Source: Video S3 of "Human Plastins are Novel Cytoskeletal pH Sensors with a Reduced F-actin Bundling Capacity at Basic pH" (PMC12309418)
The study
The authors test whether the actin-bundling proteins plastin 2 and plastin 3 (PLS3) respond to pH, using purified proteins and cultured fibroblasts.

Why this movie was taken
It is one of three example movies (S1-S3) used to look at how filaments are arranged in bundles made by PLS3; only pH 7.0 is shown in these. There are no cells: purified rabbit skeletal actin (1.5 µM, unlabelled) polymerizes with 50 nM PLS3 and 0.5 µM TRITC-phalloidin, which labels filaments (magenta), in a coated chamber filmed by TIRF microscopy. Recording began about 2 min after mixing. Bundles are brighter than single filaments. Fast-growing barbed ends look dimmer because phalloidin binds new filament slowly. Overlaid circles mark pointed ends and arrowheads mark growing barbed ends; each colour (white, cyan, yellow, green) is one filament. Text labels on the frames are the authors'. Single panel, 12 frames, printed clock 0 to 165 s (about 15 s apart if evenly spaced). Scale bar 5 µm.

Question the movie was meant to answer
When PLS3 joins growing actin filaments, how are the filaments in a bundle oriented relative to each other?

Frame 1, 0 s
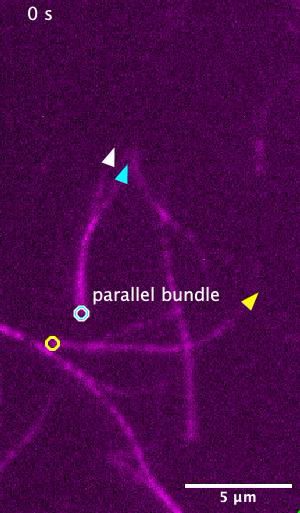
Purified actin is assembling into polar filaments that PLS3 can fasten together. ATP-actin adds mainly at the barbed end and much more slowly at the pointed end, so growth direction reveals each filament's polarity. PLS3 carries two actin-binding domains in one short polypeptide, and each can hold a different filament. In cryo-EM of purified T-plastin (PLS3), bridged filaments lie only about 15 nm apart, centre to centre (PMC9478642), too close to resolve here, so a bundle should appear as one brighter line. Plastins occur in uniformly oriented bundles such as microvilli, but that order could come from the cell rather than the crosslinker. With no cell machinery to impose polarity, the movie asks which orientations PLS3 accepts.

Assembly and bundling are already under way. The white and cyan filaments have pointed ends marked at the same place, run as one bright shaft, then splay into two faint barbed-end segments, so they are parallel and probably not yet crosslinked near their tips. The faintness fits new actin that phalloidin has barely labelled. The yellow filament points its barbed end away from the brighter, probably multifilament bundle beside its pointed end, and crosses another filament without aligning with it. Polarity here rests on the authors' markers; growth should test it.

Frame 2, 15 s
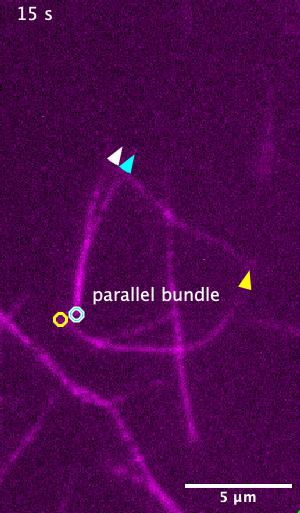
The filaments are still loosely held, and thermal motion is bringing different pairs into contact, which gives PLS3 chances to crosslink them. The yellow filament's pointed end has swung away from the thick bundle and now lies beside the white and cyan pointed ends, so its earlier contact was not durably crosslinked. The new contact is only proximity so far, since the shafts still diverge.

White and cyan remain one bright shaft with splayed tips, so crosslinking has not clearly zipped toward the barbed ends. Cyan's barbed-end mark moved about half a micrometre, close to what 1.5 µM actin should add in 15 s, but swinging contributes too. Yellow's barbed end has bent toward a faint, unmarked filament end that now reaches much farther.

The thick bundle has gone from a smooth curve to a sharp kink where a thin side filament leaves. Thermal bending should be gradual, so a local crosslink or a change in filament number probably concentrates the bend there.

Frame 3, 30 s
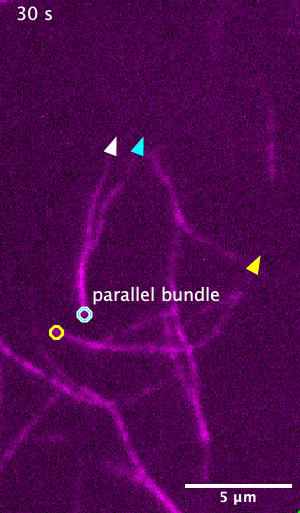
The white and cyan filaments are both elongating in the same direction away from their shared pointed ends, and this growth supports their parallel polarity. Measured straight from pointed to barbed mark, they gain roughly 0.4 and 0.8 µm, bracketing the 0.6-0.7 µm expected for 1.5 µM actin, although bending adds error.

Crosslinking still lags growth: the barbed ends have separated further, and the fork now begins closer to the pointed ends. PLS3 probably holds the older shaft, while the distal region lacks enough links to resist thermal motion. Its bonds are reversible, so links near the fork may have released.

Yellow also extends at its barbed end, but its pointed end has drifted away from the pair, so that contact was not durable either. The thick bundle keeps its kink while a strand loosens beside it, confirming several filaments and favouring a local attachment. The crossing filament also resolves into two strands; its faint new lower extension, nearly 2 µm, is too long for growth alone, so another filament probably entered the TIRF field.

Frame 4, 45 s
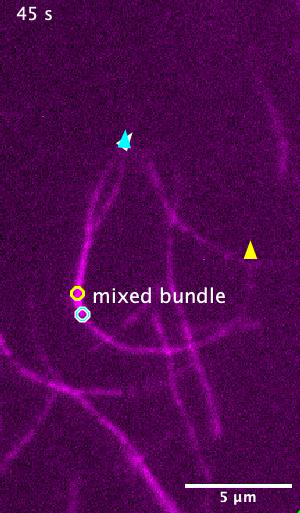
PLS3 now appears to be joining a filament of opposite polarity to the parallel pair. Yellow's pointed end has moved about 2 µm and lies roughly 1 µm along the white-cyan shaft. Pointed ends barely grow in 15 s, so yellow must have swung there by thermal motion. Within this overlap its barbed end faces the opposite way to theirs, making a mixed bundle, as the authors label it. Yellow's shaft now curves smoothly out of the pair, which fits side-by-side binding better than a chance crossing, though only persistence would establish crosslinks.

White and cyan have also rejoined slightly further toward their barbed ends, and their tips now meet around a small gap. Links probably re-formed as thermal motion brought the shafts together.

Elsewhere the thick bundle has lost its sharp kink. Its side filament, now with a visible free end, leaves about 2 µm further back, at a bright junction where a strand from the other side also meets the bundle. Its attachment point has therefore shifted, probably by peeling, but contact with the bundle is not lost.

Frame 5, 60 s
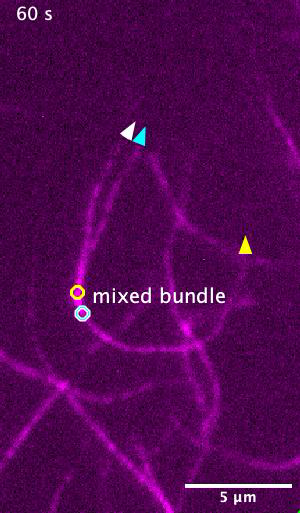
PLS3 now appears to be holding the antiparallel overlap. Yellow's pointed end stays about 1 µm along the white-cyan shaft, with almost no sliding, even though yellow's distal half bends more sharply. Earlier contacts were lost within one interval, so this persistence favours crosslinks over chance proximity, although one interval is not conclusive.

White and cyan are separating again beyond the overlap: their fork has retreated roughly half a micrometre toward the pointed ends, and their barbed ends are distinct. Cyan gains about 0.3 µm in straight-line distance, so growth continues in the same direction. Parallel polarity has not kept their distal parts joined, probably because links there are sparse and short-lived.

The two neighbouring strands now meet near yellow's shaft, with a bright spot suggesting overlap. The thick bundle bends at its bright junction, which has stayed in place since the previous frame.

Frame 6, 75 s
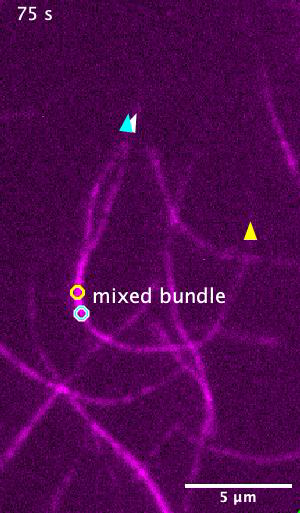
PLS3 is still holding the antiparallel overlap. Yellow's pointed end stays about 1 µm along the white-cyan shaft, now for a second interval without visible sliding, while yellow's free part straightens out its sharp bend. Thermal motion alone should have shifted an unlinked end, so crosslinks look more likely, although surface sticking could also help pin it. Yellow's barbed end advances roughly 0.7 µm, close to the expected growth, and still heads away from the overlap, so bundling has not stopped elongation there.

The parallel pair stays joined near its pointed ends, with its fork in nearly the same place, but its distal tips have converged again around a gap. Cyan's mark gains about 0.4 µm in straight-line distance. Faint signal continues about 1 µm past both marks, probably new actin that phalloidin has barely labelled, so the marks understate how far at least one filament has grown. The markers have swapped sides, so the tips probably cross; this is not yet zippering.

Among the neighbours, the bright meeting point at yellow's shaft has dispersed. One strand's upper end has splayed away while the lower shafts draw together, so that contact was transient.

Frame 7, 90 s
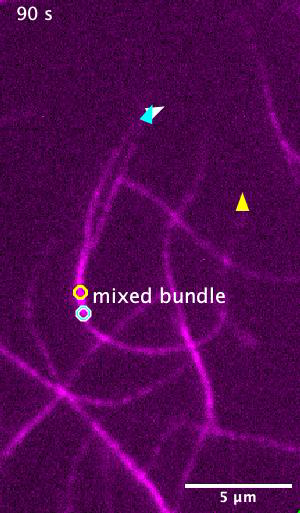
PLS3 still appears to be holding yellow antiparallel to white and cyan. The overlap stays near 1 µm for a third interval without visible sliding, even though yellow's free part bends more tightly and its barbed end travels about 1.4 µm. That is roughly twice the expected growth, so swinging must contribute. A lasting overlap under this movement further favours crosslinks, although surface sticking remains possible.

White and cyan each gain about 0.6-0.7 µm in straight-line distance, matching growth expected from 1.5 µM actin. Their fork barely moves and the gap beyond it remains, so barbed-end elongation continues without PLS3 durably zippering the distal region.

A neighbouring strand's free end has swung about 2 µm to touch one arm of the pair. It meets the arm at a steep angle, so this is contact, not yet bundling. The lower neighbouring shafts now form one brighter line, probably a newly zippered bundle, but their unmarked ends leave its polarity unknown.

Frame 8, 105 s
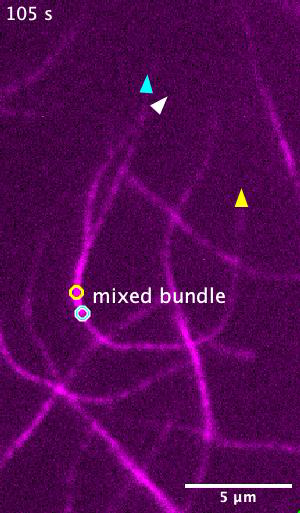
PLS3 still appears to be holding yellow antiparallel to white and cyan: the overlap stays near 1 µm for a fourth interval, although yellow's free shaft has changed shape, flattening along its middle and bending sharply just beyond the overlap. A firm hold at one end of a moving filament would concentrate bending there, but the strand crossing at that bend could also contribute.

Cyan's barbed end gains about 1.3 µm in straight-line distance and white's about 0.5 µm. Both still grow away from their shared pointed ends, but cyan's gain is roughly twice what 1.5 µM actin should add. Since faint signal already ran past both marks at 75 s, part of this jump probably comes from an earlier mark that fell short of the true tip. Yellow gains only about 0.2 µm, even when traced along its bent path, so it may be growing more slowly, although its tip is faint.

The pair's fork and distal gap remain, so zippering has not advanced. The neighbour's end still meets the arm at a bright spot, separated at most by a gap too small to resolve. It remains a steep contact and has not become a side-by-side bundle. The lower neighbouring shafts stay merged, supporting a bundle there.

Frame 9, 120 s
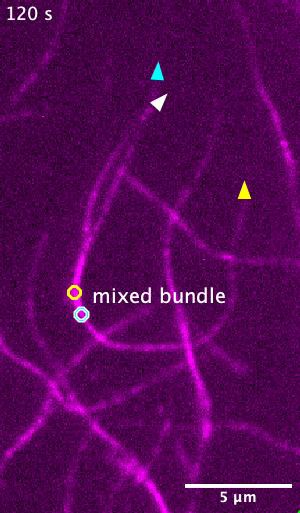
PLS3 still appears to be holding yellow antiparallel to white and cyan. The overlap stays near 1 µm for a fifth interval, with both sets of pointed ends moving by no more than about 0.1 µm. Yellow's barbed end still advances away from the overlap, by about 0.4 µm, so each orientation continues to elongate in its own direction within the mixed bundle.

Cyan gains about 0.8 µm in straight-line distance and white only about 0.2 µm. That difference need not mean unequal polymerization, since bending and faint tips affect both. The pair's arms have drawn closer while their fork barely moves, probably thermal motion rather than zippering. The neighbour's end is still on the same arm, at the same steep angle, so this contact has lasted since 90 s without turning into alignment.

The thick bundle has changed most: its compact junction has spread into two bright points, and its side strand now leaves about 1 µm further along. Local unbinding and rebinding of PLS3 could produce this rearrangement, although filaments simply shifting across one another could too.

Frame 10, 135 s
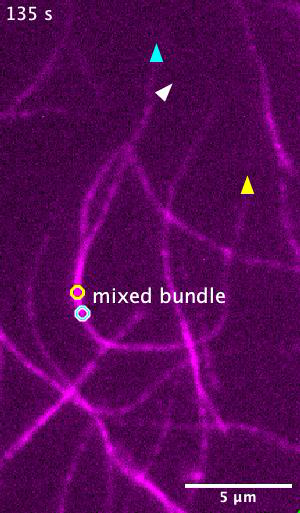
PLS3 still appears to be holding yellow antiparallel to white and cyan: the overlap stays near 1 µm for a sixth interval, with no clear sliding between the pointed ends. Cyan gains about 0.7 µm in straight-line distance and white nearly 0.5 µm, continuing their parallel growth. Yellow gains only about 0.3 µm, both at its barbed end and along its traced curve. Since 90 s it has lengthened at roughly half its earlier rate, which could reflect falling free actin or a tip too faint to follow.

The parallel pair has come together more clearly in its distal part. Its two arms, already converging at 120 s, now meet beyond a wider gap and continue as one line for roughly 2 µm toward the tips, while the proximal fork barely moves. PLS3 may be linking this newer stretch, leaving an unzippered loop, but earlier tip contacts were lost. The neighbour's end has followed to the meeting point, so its contact has lasted since 90 s, though it still joins at an angle.

The lower neighbouring bundle has splayed into two shafts, so its zippering was partly reversible. The thick bundle's side strand now curves smoothly out of it, which favours side-by-side binding over simple crossing.

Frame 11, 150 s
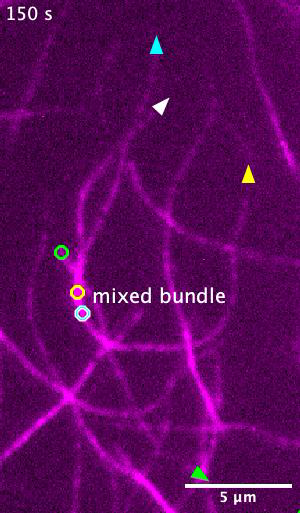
PLS3 may now be recruiting a fourth filament, newly marked green, into the mixed bundle. It is at least 12 µm long, far too long to have grown in 15 s, so it probably settled from solution into the TIRF field. Its pointed end lies about 1 µm to one side of the white-cyan shaft. It then runs along the shaft for only about 1 µm, where the shaft widens, and leaves on the other side near yellow's pointed end. Beyond there it stays separate, up to about 0.6 µm from yellow's shaft, before crossing yellow at its bend. By the authors' markers, its barbed end faces the same way as yellow's and opposite to white's and cyan's. This geometry could still be a passing contact, and one frame cannot show crosslinking.

The original antiparallel overlap persists for a seventh interval without sliding, while yellow and cyan each gain about 0.3-0.4 µm in straight-line distance. White's mark retreats about 0.7 µm as the distal tips splay, probably from bending or an uncertain faint tip rather than depolymerization. The neighbour's end has come off the arms by roughly 0.4 µm, ending a contact that had lasted since 90 s and showing that it was reversible.

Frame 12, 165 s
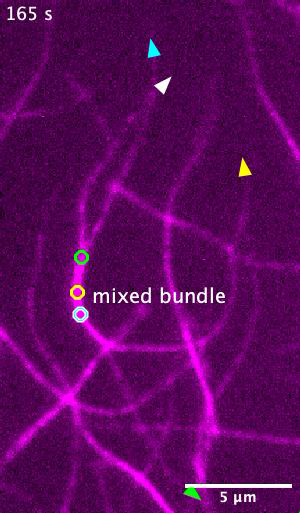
PLS3 appears to be zippering the green filament into the mixed bundle. Its pointed end, which lay to one side, has swung about 1 µm onto the white-cyan shaft, so it now overlaps white and cyan for about 2.7 µm. Beyond their pointed ends, the part of green that ran separately has closed onto yellow's own shaft, which brightens strongly for about 2 µm as far as the bend where green leaves. One filament is therefore aligned with opposite and like-oriented partners along a continuous stretch of more than 4 µm. This favours crosslinking over the passing contact that was possible before, though it is seen for only one interval. By its markers, green is parallel to yellow and antiparallel to white and cyan; its straight-line length barely changes, so growth does not test that polarity.

Yellow's overlap holds near 1 µm for an eighth interval. White gains about 1 µm while cyan and yellow hardly change, probably reflecting bending and faint tips. The pair's arms have parted again where they met, and the neighbour's end touches one.

Overall, PLS3 seems to accept both orientations: the pair's proximal parallel shaft and yellow's antiparallel overlap both persist, while distal contacts come and go.

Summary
Actin filaments elongate mainly at their barbed ends while thermal motion brings them together, letting PLS3 crosslink neighbours. From 0 s, white and cyan share a bright shaft starting at their common pointed ends. Both grow the same way, gaining about 4 and 6 µm in straight-line distance by 165 s, which supports parallel polarity. Their distal arms part and meet repeatedly, so bundling does not keep pace with growth.

Yellow makes and loses contacts until 45 s, when its pointed end joins the shaft facing the other way. That overlap, about 1 µm, lasts through 165 s without visible sliding, while yellow's free part bends and its barbed end keeps growing. Green, first marked at 150 s, touches the shaft for about 1 µm and then, by 165 s, lies along white and cyan for about 2.7 µm and along yellow's own shaft for about 2 µm more, probably through zippering. Around them, unmarked strands cross, merge and splay, as expected if individual PLS3 bonds are reversible and only multiple links make a lasting hold.

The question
PLS3 joins filaments in both orientations, so one bundle can be mixed. White and cyan are parallel: they share pointed ends from 0 s and grow in the same direction. Yellow is antiparallel to them from 45 to 165 s, with its own growth confirming its polarity. Green adds weaker support at 150-165 s, antiparallel to white and cyan and parallel to yellow, since its polarity rests on the authors' marker. This agrees with cryo-EM of purified T-plastin (PLS3), which bridges parallel and antiparallel pairs with nearly equal frequency (PMC9478642). In the companion movie of an antiparallel bundle, two filaments growing in opposite directions stay aligned over about 5 µm from 120 to 345 s.

The movie clearly shows that both orientations occur, but only partly answers the wider question. A few filaments cannot establish a preference, and the parallel proximal shaft lasted at least as long as the antiparallel overlap. PLS3 is unlabelled and no PLS3-free control is shown. The pair's pointed ends stay within about 0.4 µm from 0 s, before yellow arrives, so surface sticking could contribute to the stable overlap.

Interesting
1. The parallel shaft does not lengthen as its filaments grow by 4-6 µm: the joined part shortens from about 5 µm at 0 s to roughly 3-4 µm from 30 s on. Sparse PLS3 may not capture mobile new segments, or may bind young, phalloidin-poor actin less well. I am fairly sure of the lag, unsure of the cause. Labelled PLS3, a PLS3 titration and varied phalloidin would test this.

2. Yellow lengthens along its curved path from roughly 10 to 16 µm, similar to cyan's gain, but its rate falls from about 0.7 µm per 15 s up to 90 s to about 0.35 µm afterwards. The fall comes well after it joins the pair at 45 s, so an antiparallel hold near its pointed end is not the obvious cause; falling free actin or a tip too faint to follow are alternatives. I am moderately sure of the slowing. Tracing contour growth of bundled and single filaments, including barbed ends inside bundles, would test this.

3. A neighbour's end stays on one arm of the pair from 90 to 135 s at a steep angle, comes off at 150 s and touches again at 165 s. PLS3 might make weak angled crosslinks, although in cryo-EM T-plastin bridges mostly filaments that deviate only modestly from collinear (PMC9478642). I am not very sure; entanglement or sticking could explain it. Contact lifetimes against angle, with and without PLS3, would distinguish these.

